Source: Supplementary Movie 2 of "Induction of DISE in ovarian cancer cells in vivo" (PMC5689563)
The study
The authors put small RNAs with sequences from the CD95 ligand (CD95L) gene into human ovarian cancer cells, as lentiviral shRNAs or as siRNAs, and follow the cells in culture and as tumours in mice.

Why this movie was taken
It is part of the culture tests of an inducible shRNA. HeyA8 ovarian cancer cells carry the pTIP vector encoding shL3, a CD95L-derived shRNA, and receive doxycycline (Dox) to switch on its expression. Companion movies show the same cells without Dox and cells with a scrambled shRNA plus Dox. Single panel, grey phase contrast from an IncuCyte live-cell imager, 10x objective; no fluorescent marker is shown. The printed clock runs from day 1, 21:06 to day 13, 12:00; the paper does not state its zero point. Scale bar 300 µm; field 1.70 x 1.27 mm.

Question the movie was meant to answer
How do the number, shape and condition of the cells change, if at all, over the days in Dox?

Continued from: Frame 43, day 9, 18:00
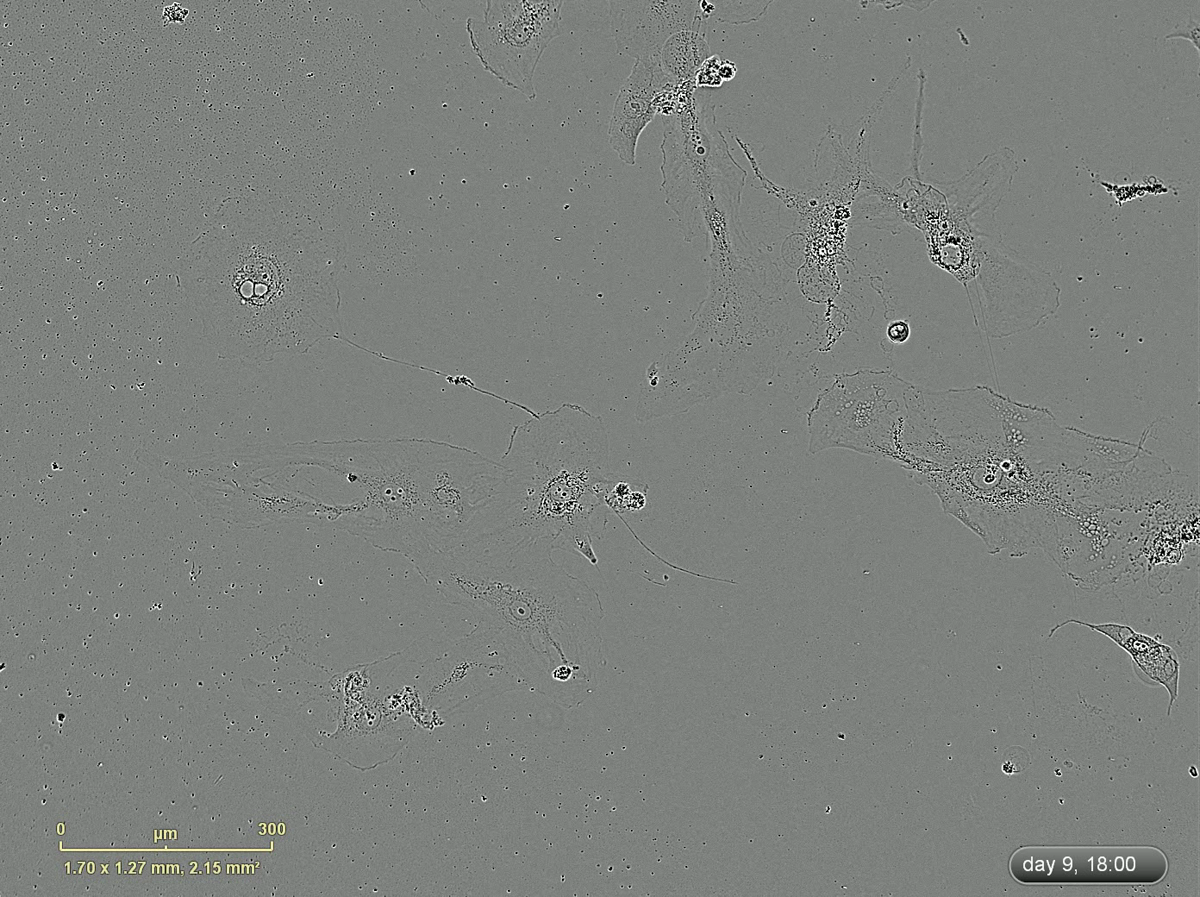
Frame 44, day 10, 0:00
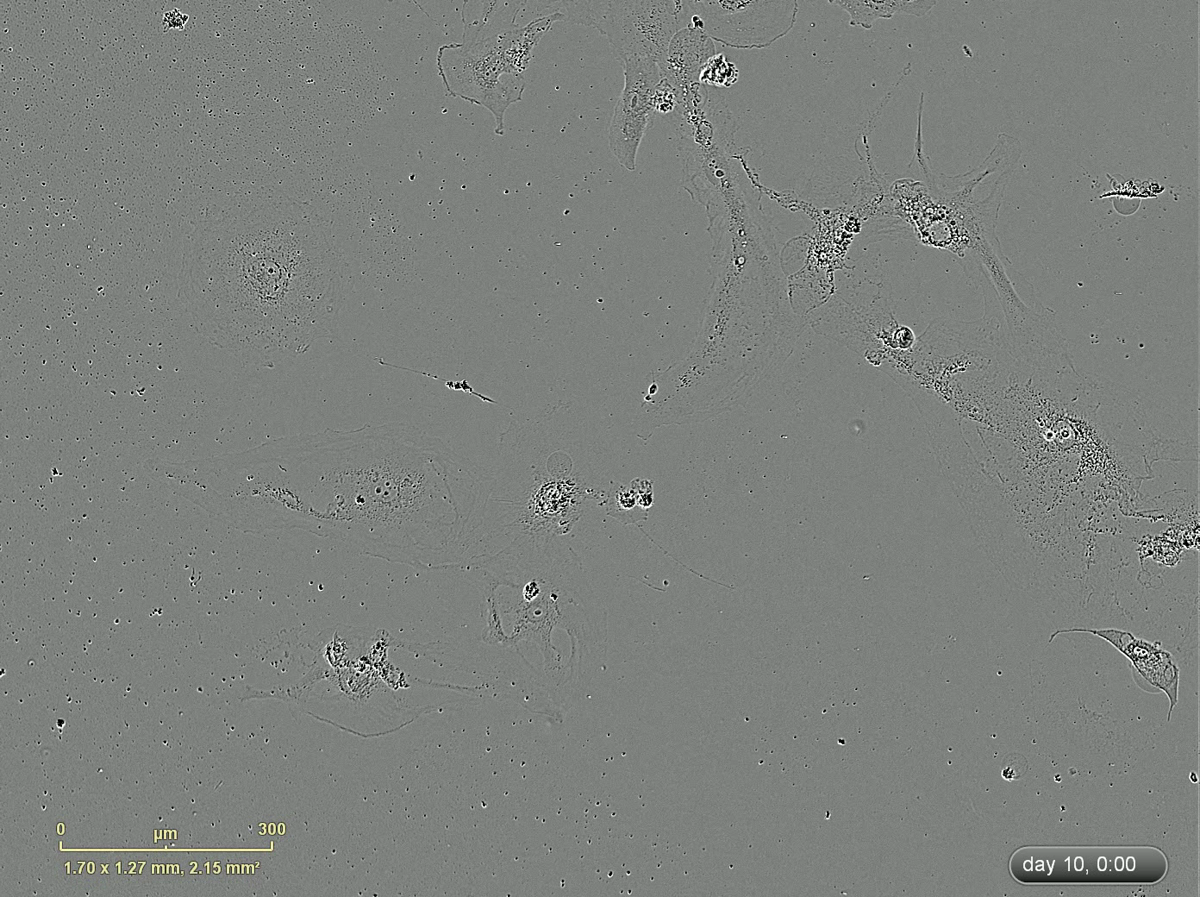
The HeyA8 cells still show no convincing division, and more of them are now pulling in or blistering. The giant cell instead shifts bodily: its nucleus travels about 110-120 µm up and right, while its granules spread into a broad fan and its crisp, ruffled margins thin out. It remains undivided, but the fading edge leaves its health uncertain.

The fan-shaped cell loses its long tail, leaving a short strand on the plastic, and becomes nearly symmetrical. Its two large vacuoles are gone; they probably emptied, shrank or broke up, so the fusion I suggested was at most transient.

The failing upper three-armed cell keeps its rounded lobes, without recovering or bursting. To its right, where the binucleate cell and a vacuole-crowded neighbour overlap, a wide lamella collapses into a narrow arm, probably as contraction outpaces protrusion. The central cell draws dense around its nucleus and shows a clear bubble, perhaps a bleb.

The spiky remnant swells a smooth blister, as dead cells do when membranes fail and water enters, consistent with secondary necrosis. The heap at lower left changes shape, so it is probably still alive.

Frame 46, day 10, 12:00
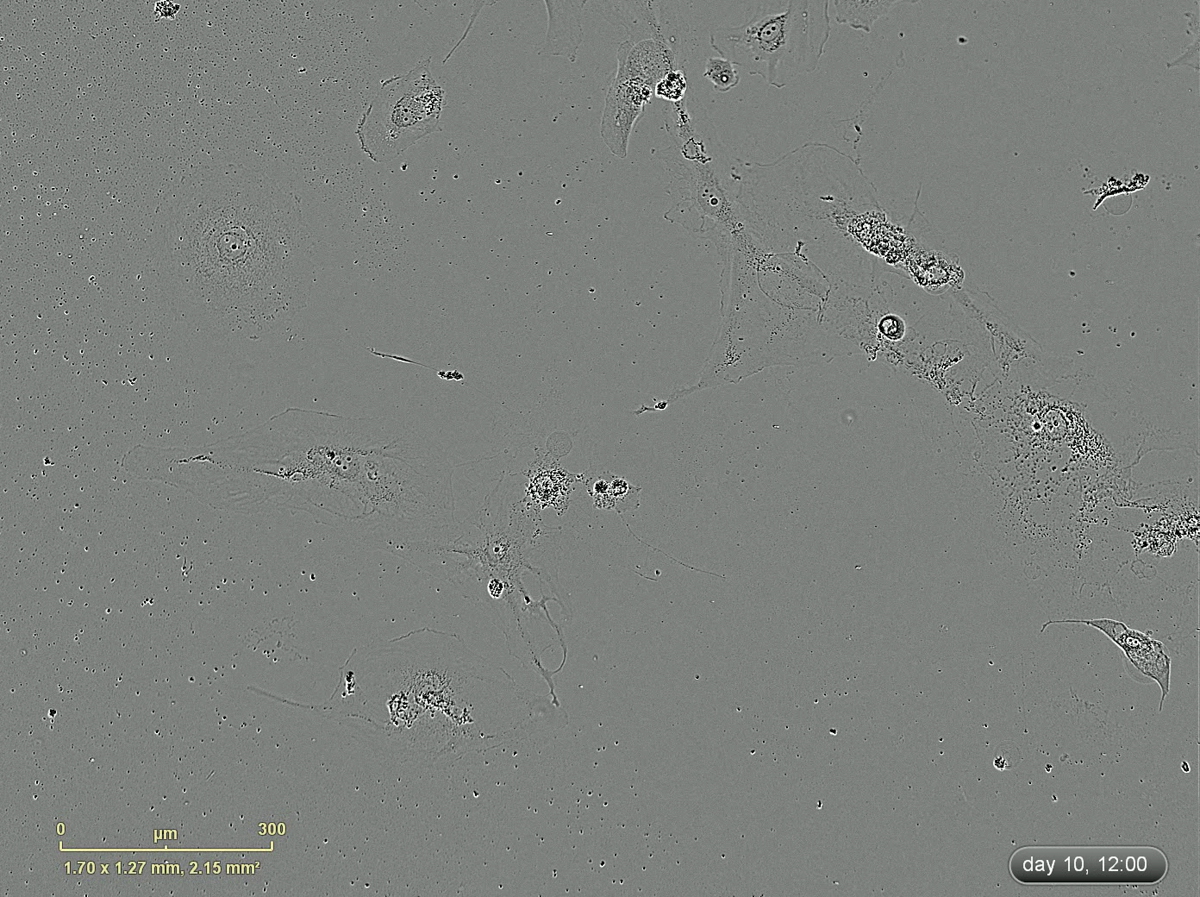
The HeyA8 survivors still show no clear division, but one cell that looked doomed recovers. The lower-left heap first stretches lengthwise, then respreads as a broad sheet, leaving part of its tail behind; it is clearly alive. Contraction here is thus sometimes reversible, perhaps through swings in actomyosin tension.

The failing upper three-armed cell does not clearly recover. It draws up against its right-hand neighbours, loses its lobes and condenses into a granular mass. A wide, thin lamella does spread up and to the left by noon, but it more likely belongs to the binucleate cell pressed beneath, one of whose nuclei shows among the granular bodies at 6:00.

The small-bodied cell below the central one crawls about 80 µm upward, trailing two strands. The giant cell stops: its nucleus keeps within about 5 µm of its place for twelve hours. The central cell remains contracted, its bubble unchanged.

Near the upper edge, a small cell roughly 50 µm wide appears where a granular sphere lay. That sphere may have respread, or shifted left and uncovered it; a daughter cell is possible but unproven.

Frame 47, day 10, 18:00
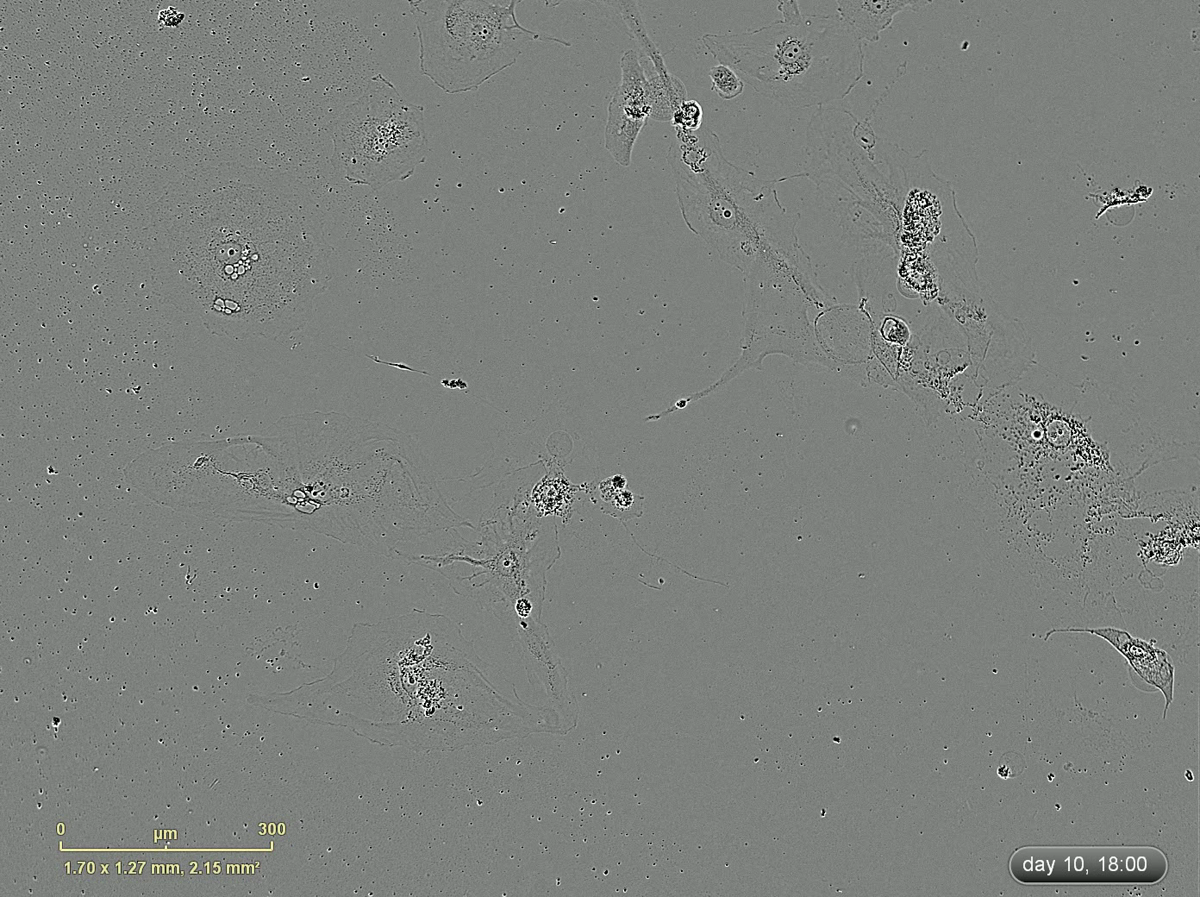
The HeyA8 cells' fluid-handling compartments are now the most visibly disturbed. The nearly symmetrical cell at upper left, granular but without large vacuoles at noon, holds two clusters of rounded, clear ones, and a similar cluster appears in the long, flat cell below it. Swelling or fusion of endosomes, lysosomes or macropinosomes would probably do this within six hours. Both cells stay well spread, and the first has gained and lost large vacuoles before, so this looks like recurring stress rather than proof of death.

Motility persists without a clear division. A broad cell crawls in over the upper edge, an arrival rather than a birth. The two granular masses at central right swing together by roughly 45 degrees, while the thin sheet around them loses its upper-left margin and spreads to the right; a living cell beneath is probably redirecting its protrusion and carrying them.

The small cell near the upper edge pulls in to a compact, bright-rimmed oval. Mitotic rounding, weakened adhesion or early death could explain it. The giant cell remains undivided.

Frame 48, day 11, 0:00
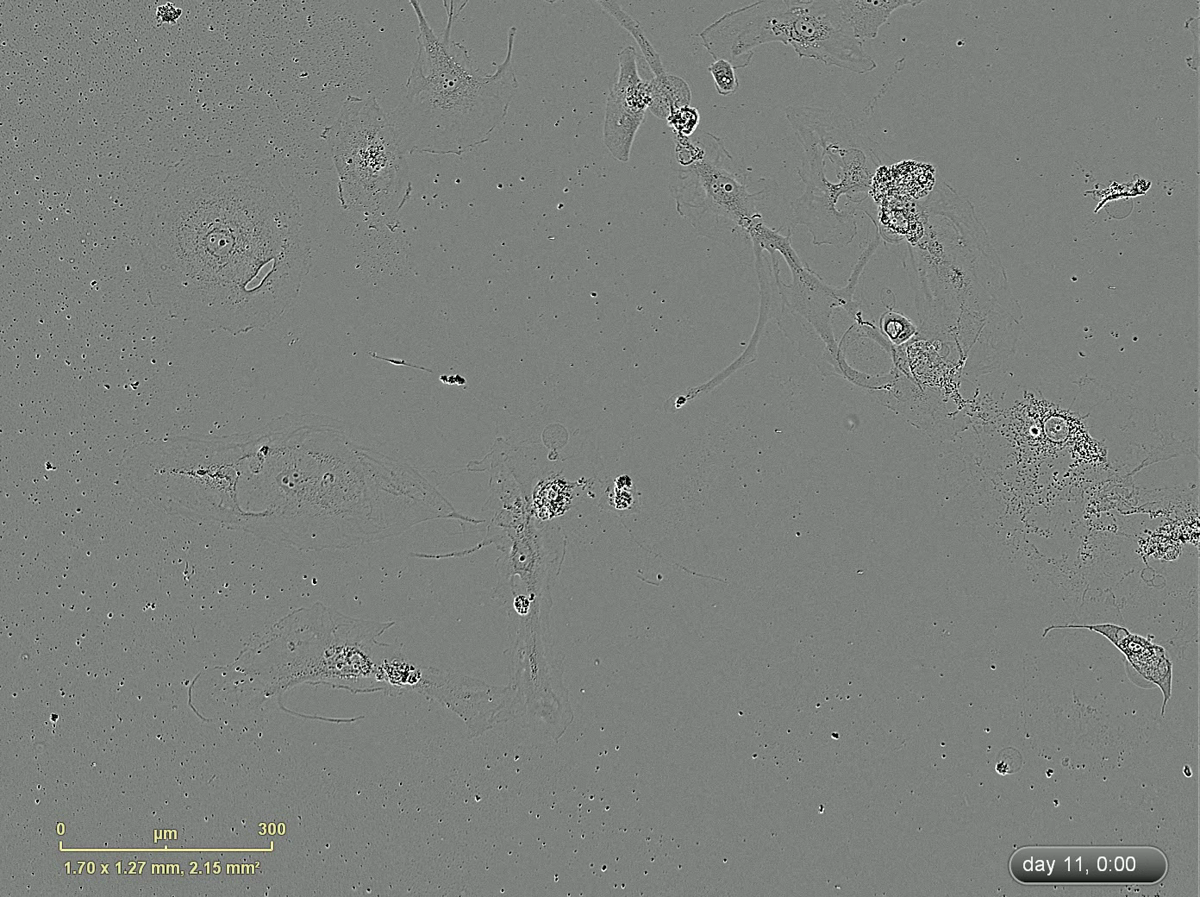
The HeyA8 cells' vacuoles now appear to be fusing. In the nearly symmetrical upper-left cell, two clusters of clear vacuoles give way to one elongated vacuole about 60 µm long, while the cell stays broad and flat. This revives the fusion reading I had limited to something transient, although emptying and refilling could look similar. The long cell below loses its cluster too; its right-hand part shows two nucleus-like outlines, so it may be binucleate.

Contraction dominates elsewhere. The thin sheet left of the central-right granular masses narrows into branched arms, probably as actomyosin pulls in unsupported margins between lasting adhesions. Those granular masses shift tens of micrometres upward. The broad lower-left cell draws in and moves left, leaving curved strands behind.

The small oval near the upper edge remains compact and undivided after six hours, so normal mitosis is unlikely; mitotic arrest, weak adhesion or dying remain possible. The giant cell barely changes, and no division is clear.

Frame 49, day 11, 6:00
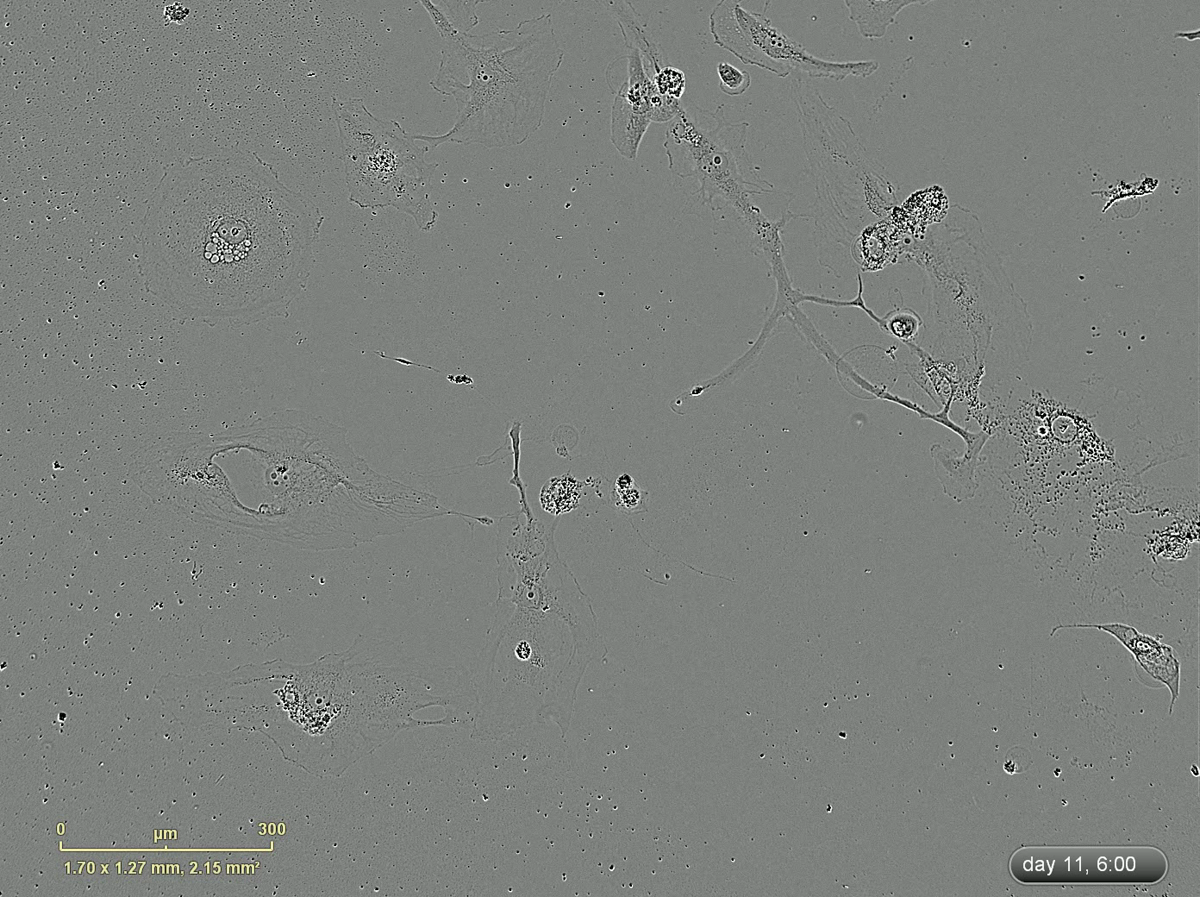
The HeyA8 cells' vacuoles prove to be in flux: the upper-left cell's single elongated vacuole gives way to a cluster of about a dozen rounded ones beside the nucleus. Swollen endosomes or lysosomes are probably dividing, or emptying while others fill, so the fusion I suggested was not a one-way progression. The cell stays broad.

Contraction continues in the branched cell, whose thin sheet becomes narrow cables. One runs over 300 µm and carries a small lamella at its end, so actin still builds a front far from the cell body. The broad cell at the upper edge also narrows to a spindle, while the lower-left cell respreads and shifts its granular centre leftward.

The small-bodied cell below the central granular sphere extends downward, thinning its upper part into a tail. That sphere stays behind, so it may be a separate, perhaps dying body.

The small oval is still undivided after twelve hours, making normal mitosis very unlikely. The giant cell barely changes.

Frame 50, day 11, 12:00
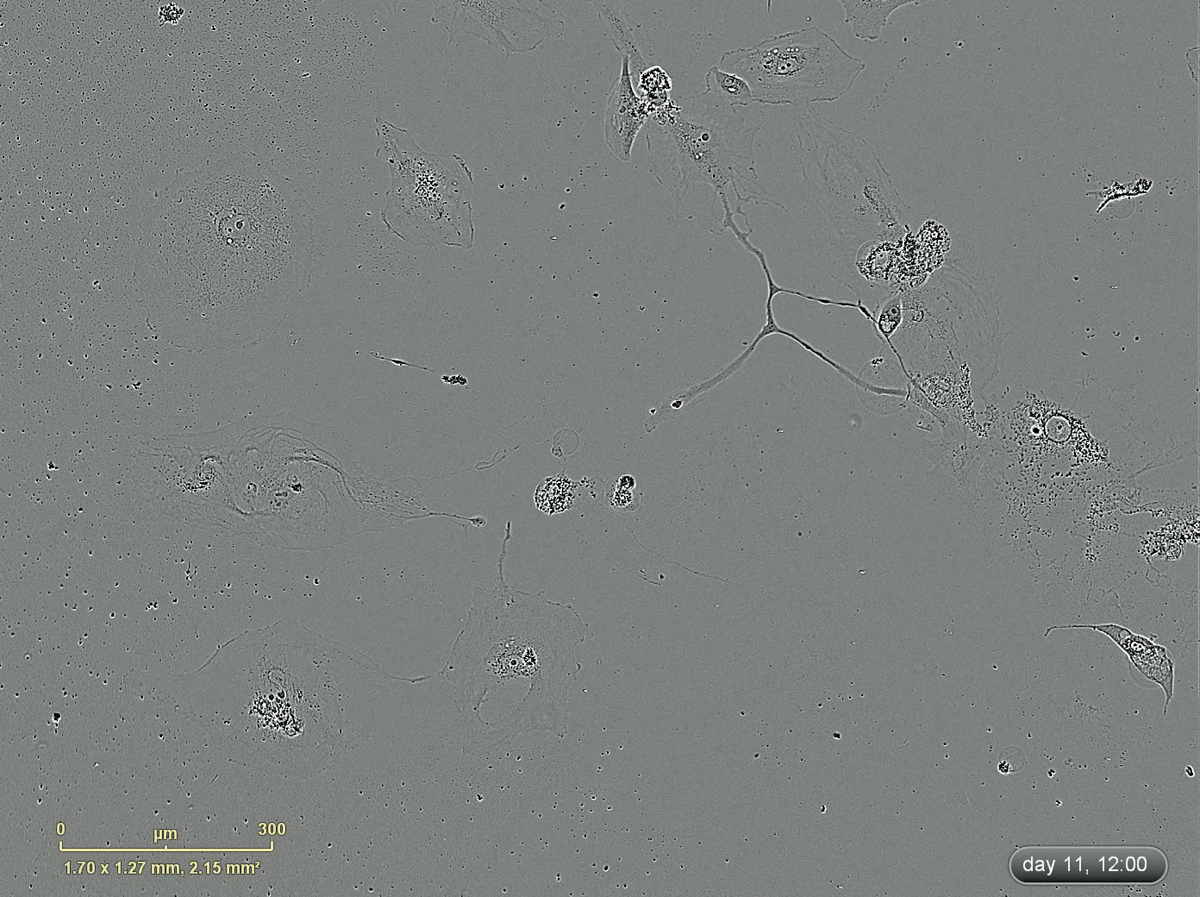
The HeyA8 survivors mostly recover their spread over these six hours, with no clear division. The small oval near the upper edge loses its bright rim and flattens, apparently as one cell, so it was not dying; a temporary loss of adhesion or mitotic slippage could explain its long rounding. Its spindle-shaped neighbour broadens to about 200 µm. The bright-rimmed sphere beside the branched cell, round and almost in place since day 8, 18:00, becomes a flatter teardrop with a visible nucleus, so a cell can stay rounded for more than two days and still readhere. Rounding here is therefore often reversible.

The upper-left cell loses its vacuole cluster and keeps a broad sheet with dispersed granules, so the swollen compartments probably emptied or shrank.

Tension still dominates the branched cell: its cables thin, and its lower-right arm shortens by about 100 µm, losing the terminal lamella, while its lower-left arm lengthens. The small-bodied cell at lower centre draws in most of its tail as its body spreads, so rear release can succeed. The giant cell barely changes.

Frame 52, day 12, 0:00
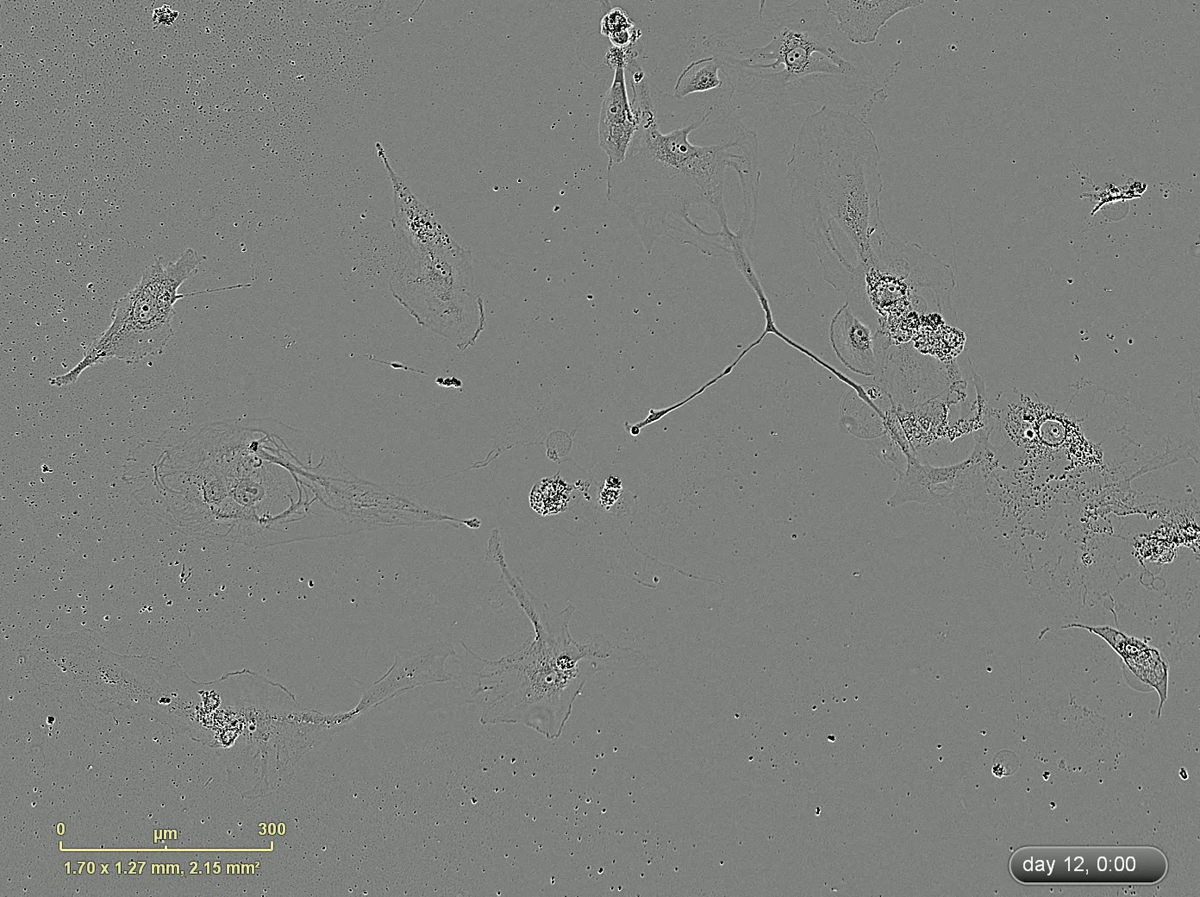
The HeyA8 survivors spend these twelve hours polarising, still without a clear division. The broad upper-left cell breaks symmetry: by 18:00 it is drawing out, and by midnight it is a compact spindle whose nucleus has moved about 175 µm down and left. Rho-driven contraction at the rear probably pulled in the sheet. Its right-hand neighbour lengthens to nearly 300 µm behind a curved front.

At central right, a thin, striped cell with its own cluster of nucleoli stretches out above the granular masses by 18:00. The masses therefore seem to be passengers, probably dead, on a living, still tensed cell.

The branched cell's upper right arm detaches, shrinks to a swollen stub by 18:00, then is absorbed, while a thin sheet returns around the cell body; broken adhesion lets tension retrieve an arm. The teardrop beside it spreads into a fan, so the long-rounded cell was alive.

The lower-left cell stretches to over 500 µm, if both strands belong to it. The small oval moves off from its neighbour, still single.

The giant cell's nucleus and granules scarcely move while its neighbours remodel, so it has lost motility and may be dying or already dead.

